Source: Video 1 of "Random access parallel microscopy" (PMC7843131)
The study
The authors build a microscope with no moving parts. Each sample has its own small lens and LED, and one parabolic mirror sends the light to a single camera. Only the sample whose LED is on reaches the camera, so switching LEDs switches samples. They test it on cultured heart cells and on C. elegans.

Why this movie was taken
It shows recordings from one 96-well plate at different temporal resolutions. Adult C. elegans are in liquid (M9 buffer) at room temperature. The plate experiment used wild type and the mitochondrial mutant nuo-6(qm200); the frames shown do not label which well holds which. Imaging is bright-field, with no fluorescent marker. Left: a grid of 80 wells (8 across, 10 down), labelled 1.5 fps; four are blank and some are partly blocked by hardware. Right, at the end: the red-boxed well enlarged, labelled 120 fps, slowed 4x. The camera's 120 fps is shared among the active wells. Intermediate views were not checked. No scale bar or clock in the frames shown.

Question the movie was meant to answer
What can be seen of the worms and their movement when the camera's frames are divided among many wells or given to fewer?

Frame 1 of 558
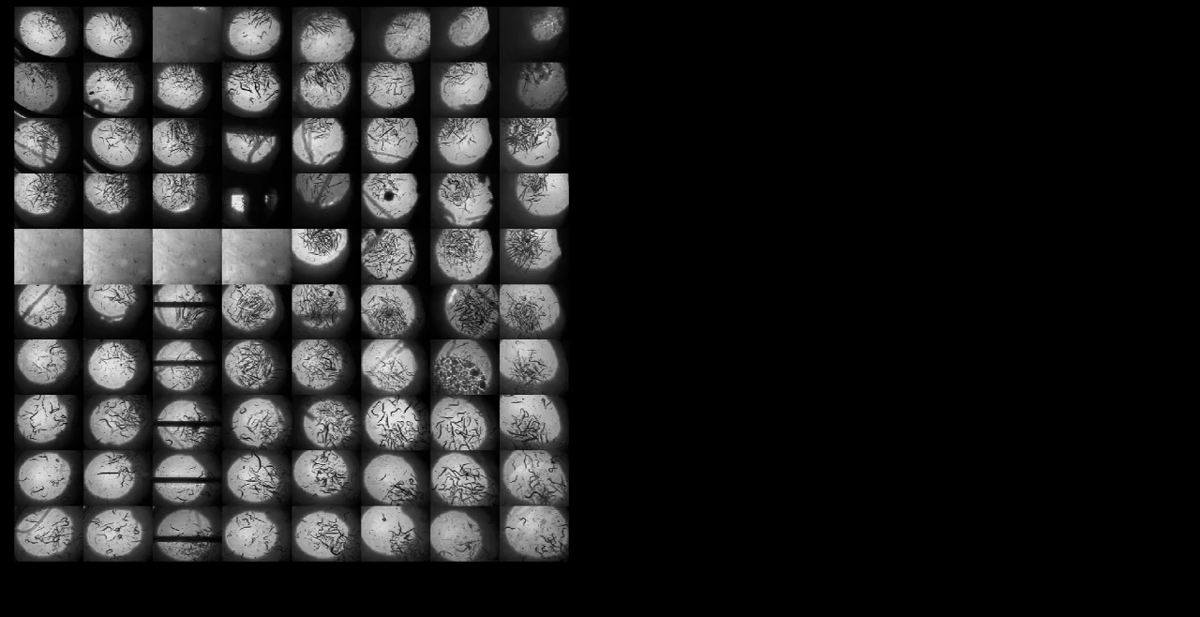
Each well holds a population of adult C. elegans suspended in M9, where a worm normally swims by sweeping its whole body into alternating dorsal and ventral C-shaped bends. Body-wall muscle drives each bend: cholinergic motor neurons contract one side while GABAergic neurons relax the other, and stretch feedback helps carry the bend along the body. From other work, wild-type adults complete roughly two such cycles per second. Mitochondria supply much of the ATP for this effort, and nuo-6 encodes a complex I subunit; the qm200 mutation impairs respiration and is known to slow swimming. Which wells hold mutants cannot be told here.

In this frame, the worms appear as dark, slender bodies because their tissues scatter and absorb transmitted light. Many are curved and others nearly straight, consistent with swimmers caught at different phases, though a still cannot separate active bending from a resting posture. Density differs greatly: some wells hold scattered individuals, others tangled crowds, probably from uneven dispensing and settling, and crowding could itself hinder strokes. The experiment asks how much of this rhythm survives sampling. At 1.5 fps, a two-per-second stroke is undersampled, so the plate view can reveal whether worms move but not their true beat; the enlarged 120 fps view, not yet shown, should resolve it.

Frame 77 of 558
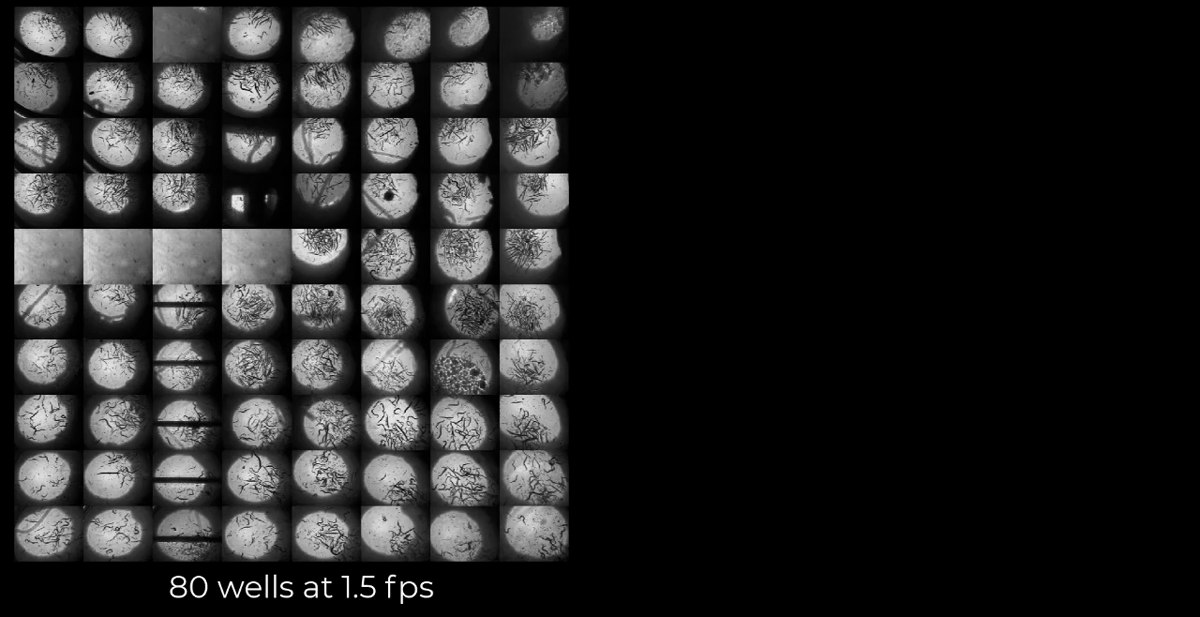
The worms are changing body shape without dispersing. In the sparser lower wells, some individuals differ in curvature or orientation from the first frame, while each well's crowds and open areas stay largely where they were. The wells and their debris hold position, so the bodies themselves move. The blank wells stay featureless, but each well has its own LED, so they cannot rule out small brightness changes elsewhere.

This pattern fits strokes that bend the body back and forth with little net travel. The worms are denser than M9 and have probably settled near the well floor; in crowded wells, contact with neighbours may also restrict movement. Some worms may be resting.

The plate view has refreshed only ten times, so at 1.5 fps about 6.7 s of worm time has passed. Wells differ in how much they change, but no pattern across the plate emerges, so these frames cannot reveal a nuo-6 slowing. This sampling reliably captures rhythms only below 0.75 cycles per second. A regular two-per-second stroke would alias to an apparent half cycle per second, so seemingly slow bending need not mean weak muscle or low ATP.

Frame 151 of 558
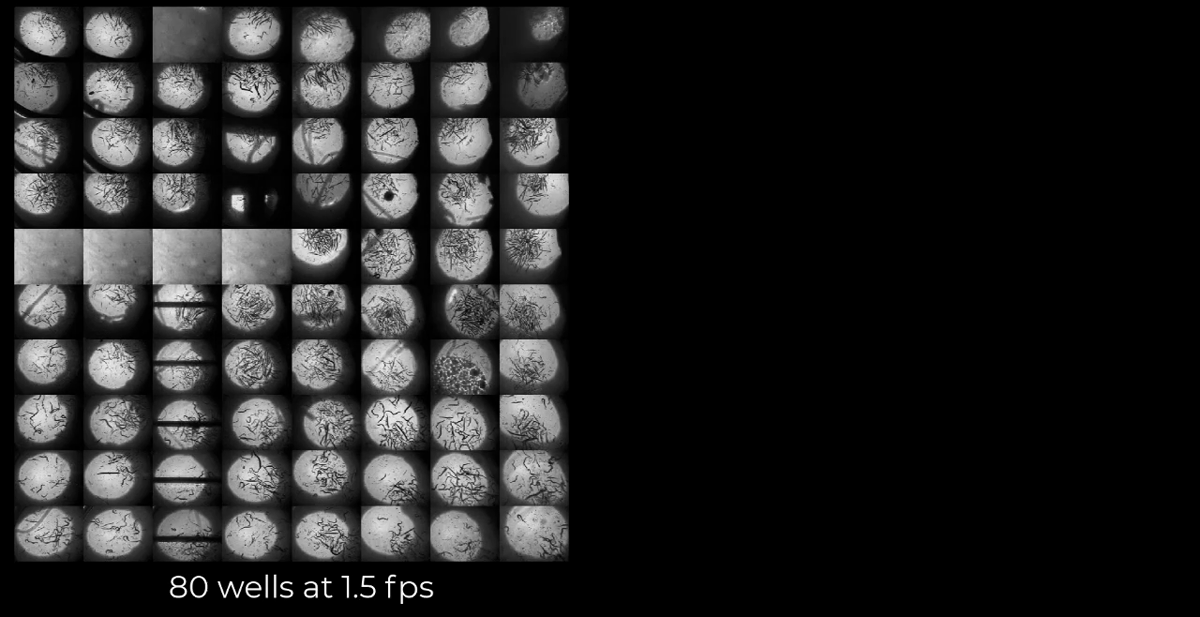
The worms keep changing posture within largely stable populations, with no sign that the plate as a whole is speeding up or becoming still. In several of the sparser lower wells, individuals again differ in curvature or orientation, while the crowded wells keep their dense clusters and clear margins. The round dark object in one upper well stays in place as the worms near it shift slightly, which argues against movement of the whole well as the only cause.

Ongoing motor activity would explain this: body-wall muscles keep reshaping each worm, but opposing strokes largely cancel and neighbours limit displacement. The differing postures suggest that worms bend out of step, as expected if each nervous system generates its own rhythm. Some individuals could be resting, since C. elegans in liquid is known to alternate swimming with quiescence. These widely spaced samples cannot separate pauses from repeated stroke phases, or nuo-6 from wild type.

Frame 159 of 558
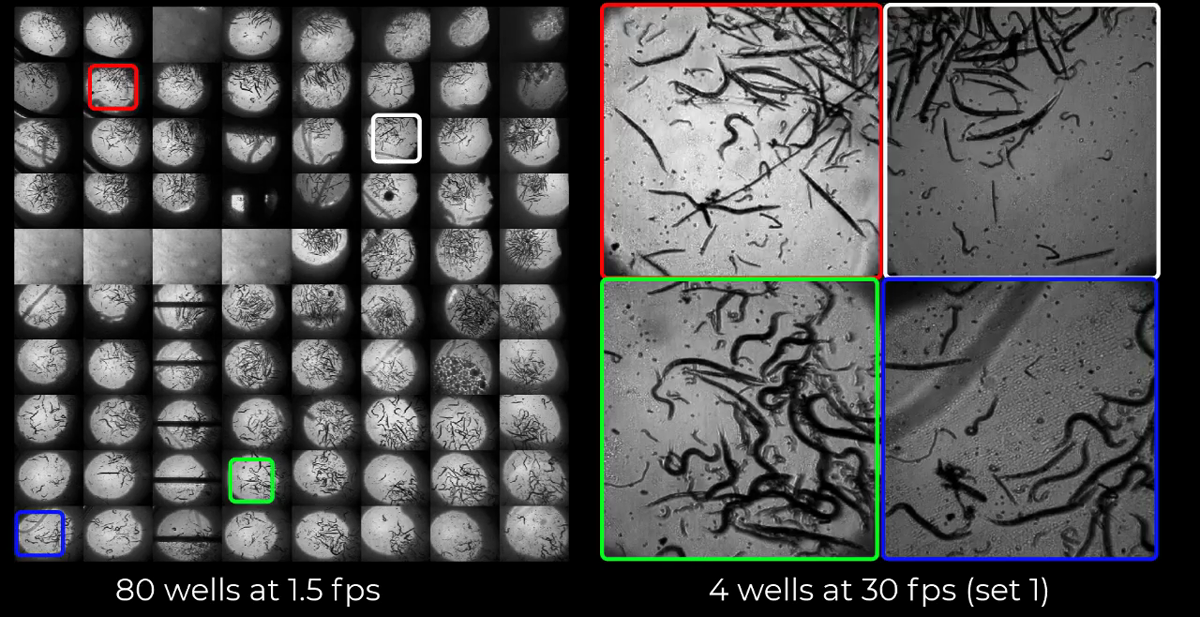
Closer views of four wells show that these populations do not share one posture. In two upper wells (red and white boxes), many worms lie straight and rod-like, and several radiate from one point on a thin strand, probably snagged on a fibre. In the two lower wells (green and blue), many worms hold deep bends, often S-shaped.

Bends require uneven muscle shortening along the body, whereas straight worms could be between strokes, quiescent, paralysed or dead. So many straight bodies suggest less activity in the upper wells, but genotype, health and handling could each explain it. Swimmers usually form C-shapes; S-shapes are more typical of crawling, perhaps here from contact with the floor or neighbours.

Much smaller worms, probably larvae, lie among the adults, so my earlier description of the wells as adult populations was too simple. Postures barely change between adjacent views, as expected over about 1/30 s: a two-per-second stroke would get roughly 15 samples per cycle.

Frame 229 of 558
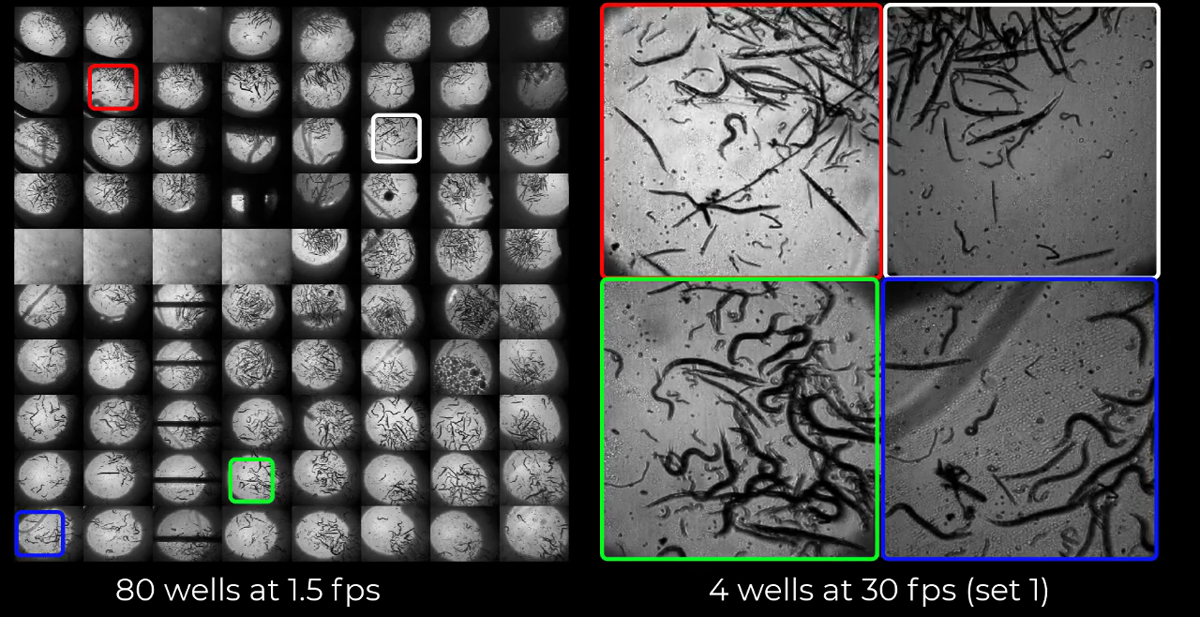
The adults now show very different motor states. In the blue-boxed well, an adult at the upper edge, with open fluid around its free end, swims: it curls into an open C, straightens, bends the opposite way and repeats, about every 20 frames. That is roughly 0.65 s, or 1.5 strokes per second if playback is real time, close to the two per second known for wild type. Each new bend appears at the free end and passes along the body, as expected when body-wall muscle contraction alternates between sides. Most other adults in this well barely move.

In the green-boxed well, adults shift their S-bends gradually within the tangle, closer to crawling-type bending; drag from neighbours and the well floor probably contributes.

In the two upper wells nearly all the adults keep the same straight posture and place, which supports inactivity rather than a pause between strokes. Small worms beside them do curl and uncurl, one briefly into a ring, so the fluid in these wells is not stopping all movement. The still adults could be quiescent, paralysed or dead. A nuo-6 defect alone would be expected to slow strokes rather than abolish them, and genotype remains unlabelled.

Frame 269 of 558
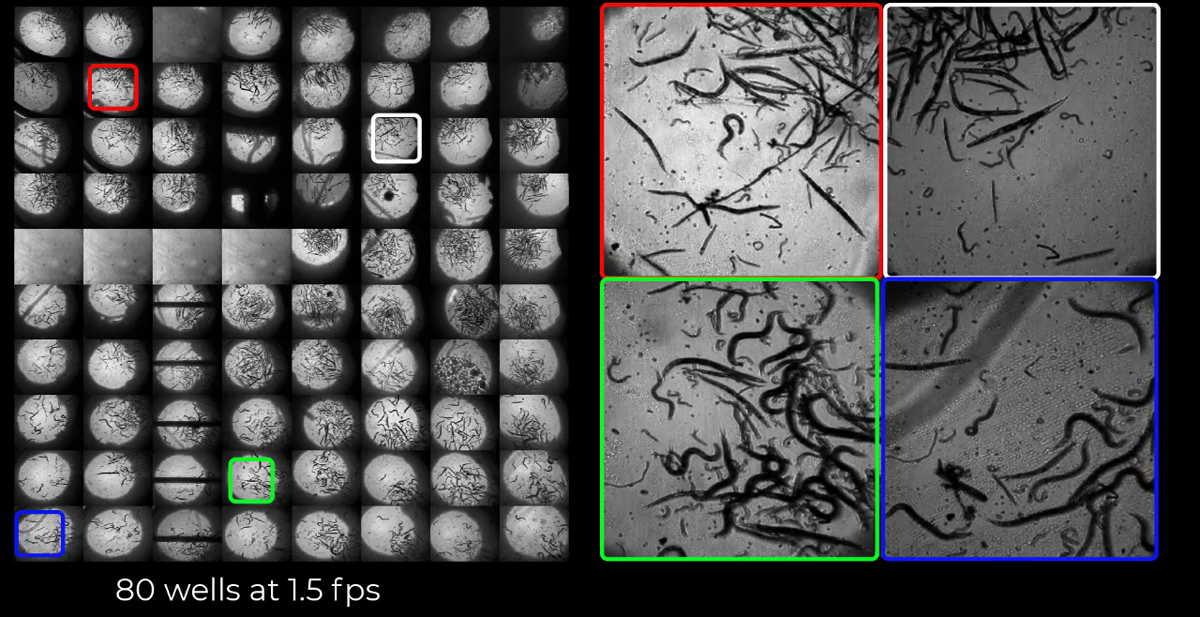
The worms keep the same range, from vigorous swimming to stillness, and a fast rhythm now shows in a young animal too. In the green-boxed well, a small, probably larval worm at the open margin bends into a hook, passes through a straighter shape, curls the opposite way and then repeats the sequence, as expected when body-wall muscle on the two sides contracts alternately. One cycle spans about 26 movie frames, or 0.9 s if playback is real time, and consecutive frames hide no faster beat.

The adult at the upper edge of the blue-boxed well is faster still, completing two more strokes about 18 frames (0.6 s) apart. Fast swimming is therefore not confined to small animals. Its neighbours, in contact with each other or the floor, hardly bend. In the green-boxed tangle, one adult deepens into a high arch and another closes into a ring, each only once in this interval. Contact, lower energy supply or age could contribute to the difference.

Adults in the two upper wells still hold their postures, a few only swaying slightly, while small neighbours bend. Their inactivity now looks sustained, though paralysis, quiescence and death remain indistinguishable.

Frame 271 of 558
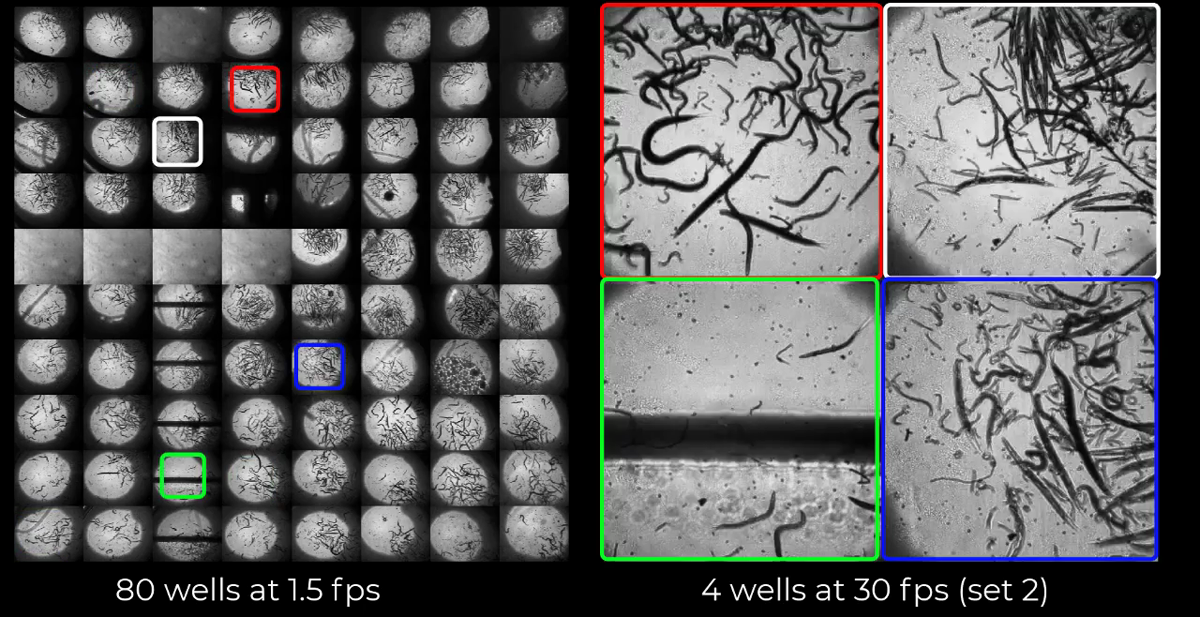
The worms have not changed posture all at once: the view has switched to four different wells, so this frame shows differences between populations rather than a response. In the upper well at left (red box), large adults hold deep S-bends and hooks, as expected when dorsal and ventral muscles shorten at different points along the body, though a few neighbours lie straight. In the other upper well (white box), most larger worms are straight, many packed side by side. Bodies that are not bending could settle together like rods, but a still cannot show whether these are inactive.

The lower wells hold a few adults, two gently curved and one sharply hooked (green box), and a mix of nearly straight adults and curled small worms (blue box). My earlier contrast of still upper wells with active lower ones should not be extended to the plate, because bent and straight populations now sit close together in its upper part. Genotype, age or health could explain the mix. The "30 fps" label supports the sampling rate I assumed, enough to follow a two-per-second stroke.

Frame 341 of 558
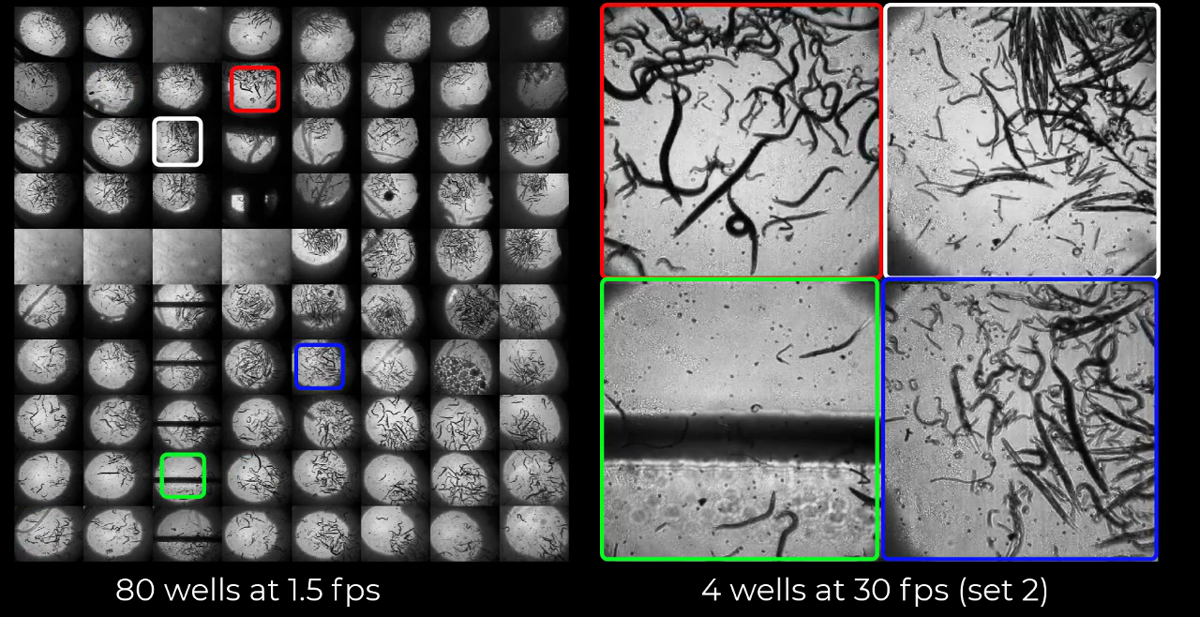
The large adults in the red-boxed well are bending actively but slowly. The one that starts in a tight S pulls its midbody through straight and into the opposite bend over about the first second, then slowly unwinds it into a nearly straight posture. Dominant muscle contraction has therefore switched sides. Successive straight midbody postures lie about 1.6 s apart if playback is real time, so a full cycle would take about 3 s, far slower than a two-per-second stroke. Nearby, a straight adult folds one end under itself and closes into a ring within about a second, then holds it. Sustained shortening of muscle on one side could do this; coiling is known in turns and in stressed or ageing swimmers, but the cause is unclear here.

A straight adult between them does not move, so sharing fluid with active worms is not enough to set it bending. In the white-boxed well most adults stay still, which supports the inactivity their packing suggested, but one hooks an end and then straightens it. In the blue-boxed well a slender, mid-sized worm in open fluid makes full alternating C-shaped strokes about every 0.8 s, so this plate holds real swimmers as well as slow benders. Smaller worms curl into hooks and rings, while several of the largest adults barely change. Genotype remains unlabelled.

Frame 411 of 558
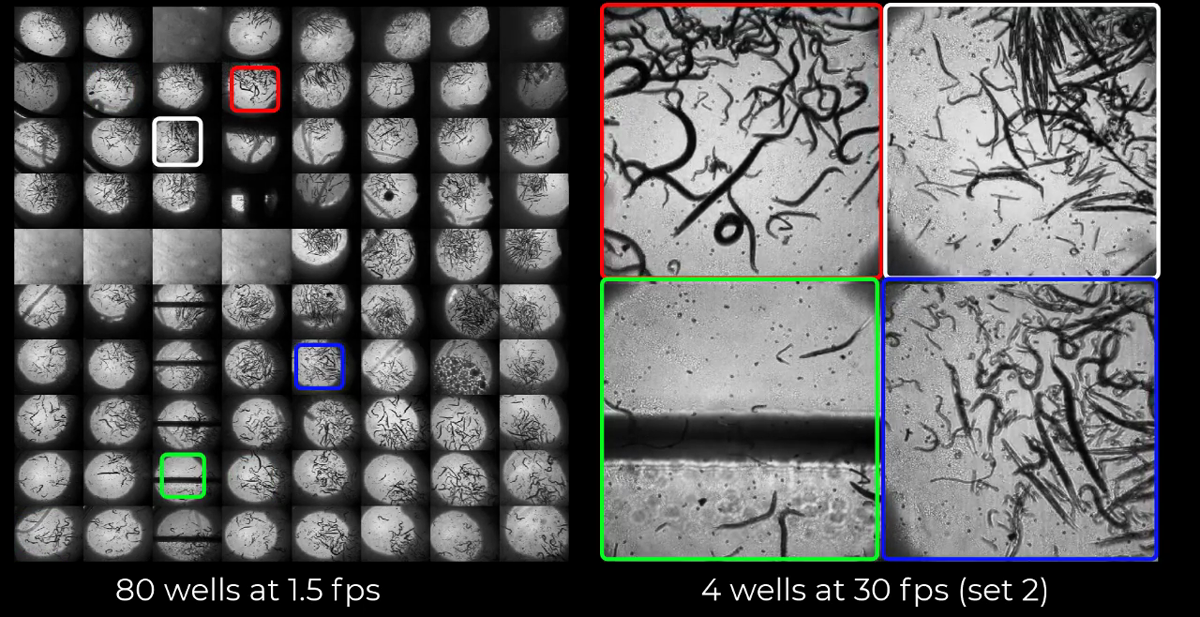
The large adults in the red-boxed well keep up their slow alternating rhythm. One deepens a C, passes through a straighter posture, then curls into a hook the opposite way and begins to open it, so dominant muscle contraction has again switched sides. The two extremes lie about 1.6 s apart if playback is real time, which with the previous switch gives a cycle of roughly 2.6 to 3 s. Consecutive frames show no faster strokes, so the slowness is real. Slow motor rhythm, limited energy supply or contact with neighbours could contribute.

The ringed adult below it opens and closes its coil. The blunter end, probably the head, swings out and straightens, bending slightly the other way at its tip, then curls back; the coil itself loosens into a hook and tightens again to the same side, in about 2 s. The midbody never bends the other way, which suggests biased motor output rather than a locked muscle, though its cause is unclear.

The straight adult between them remains still. In the white-boxed well most adults do too, but the one that bent earlier now hooks its other end and arches more deeply. The slender blue-boxed swimmer has quickened to a stroke about every 0.7 s, so slow bending is not imposed on all worms here. Genotype remains unlabelled, so the slowness cannot be assigned to nuo-6.

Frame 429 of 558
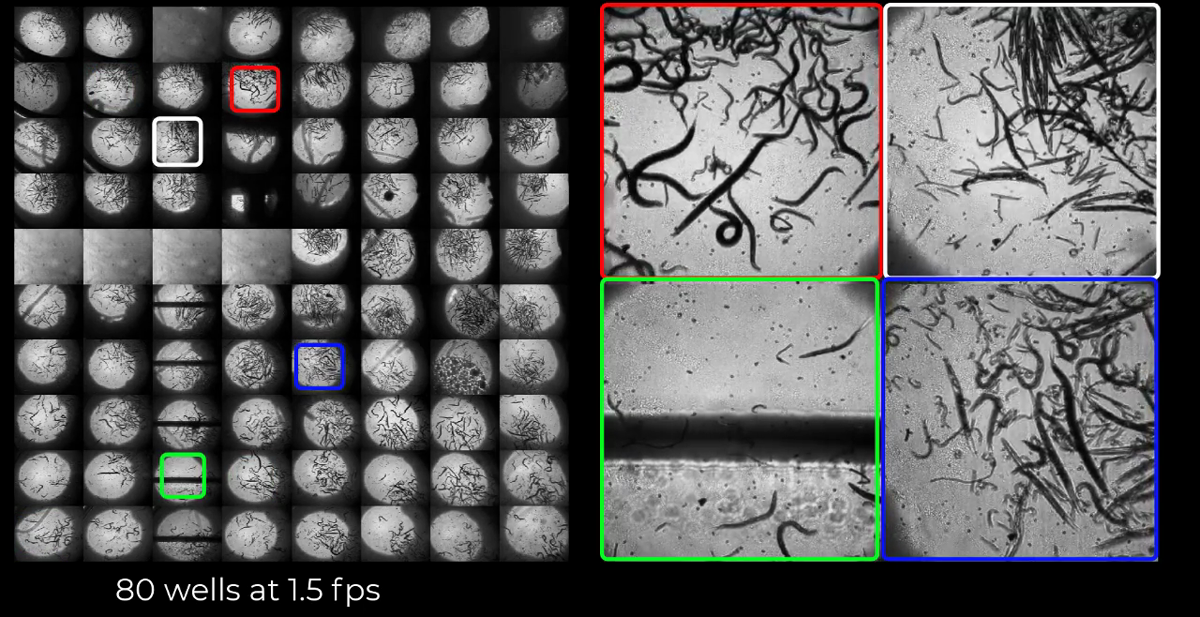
The large adults in the red-boxed well carry their slow bends forward without a break over these 0.6 s. The adult that had been hooked swings its lower end out and then bends it back the opposite way, so its single hook becomes an S. A new contraction has begun at one end while the earlier bend persists further along, as expected of a wave passing along the body-wall muscle. A worm at the well's lower margin sweeps its loop out of view and partly back, uncovering a small clump of debris it had encircled.

The coiled adult keeps its midbody ring while its free end slides out from beneath it and straightens. This again shows that the end can relax while the midbody stays bent to one side, consistent with persistently biased motor output. The straight adult beside it keeps its place and shape, which supports sustained inactivity.

In the green-boxed well, the hooked adult at the lower margin rounds its bend and turns its tip outward, a partial stroke in the same time. In the white-boxed well the adult that had arched flattens again while most others stay still. These adults remain slow beside the slender blue-boxed swimmer, which completes most of a full stroke over the same frames.

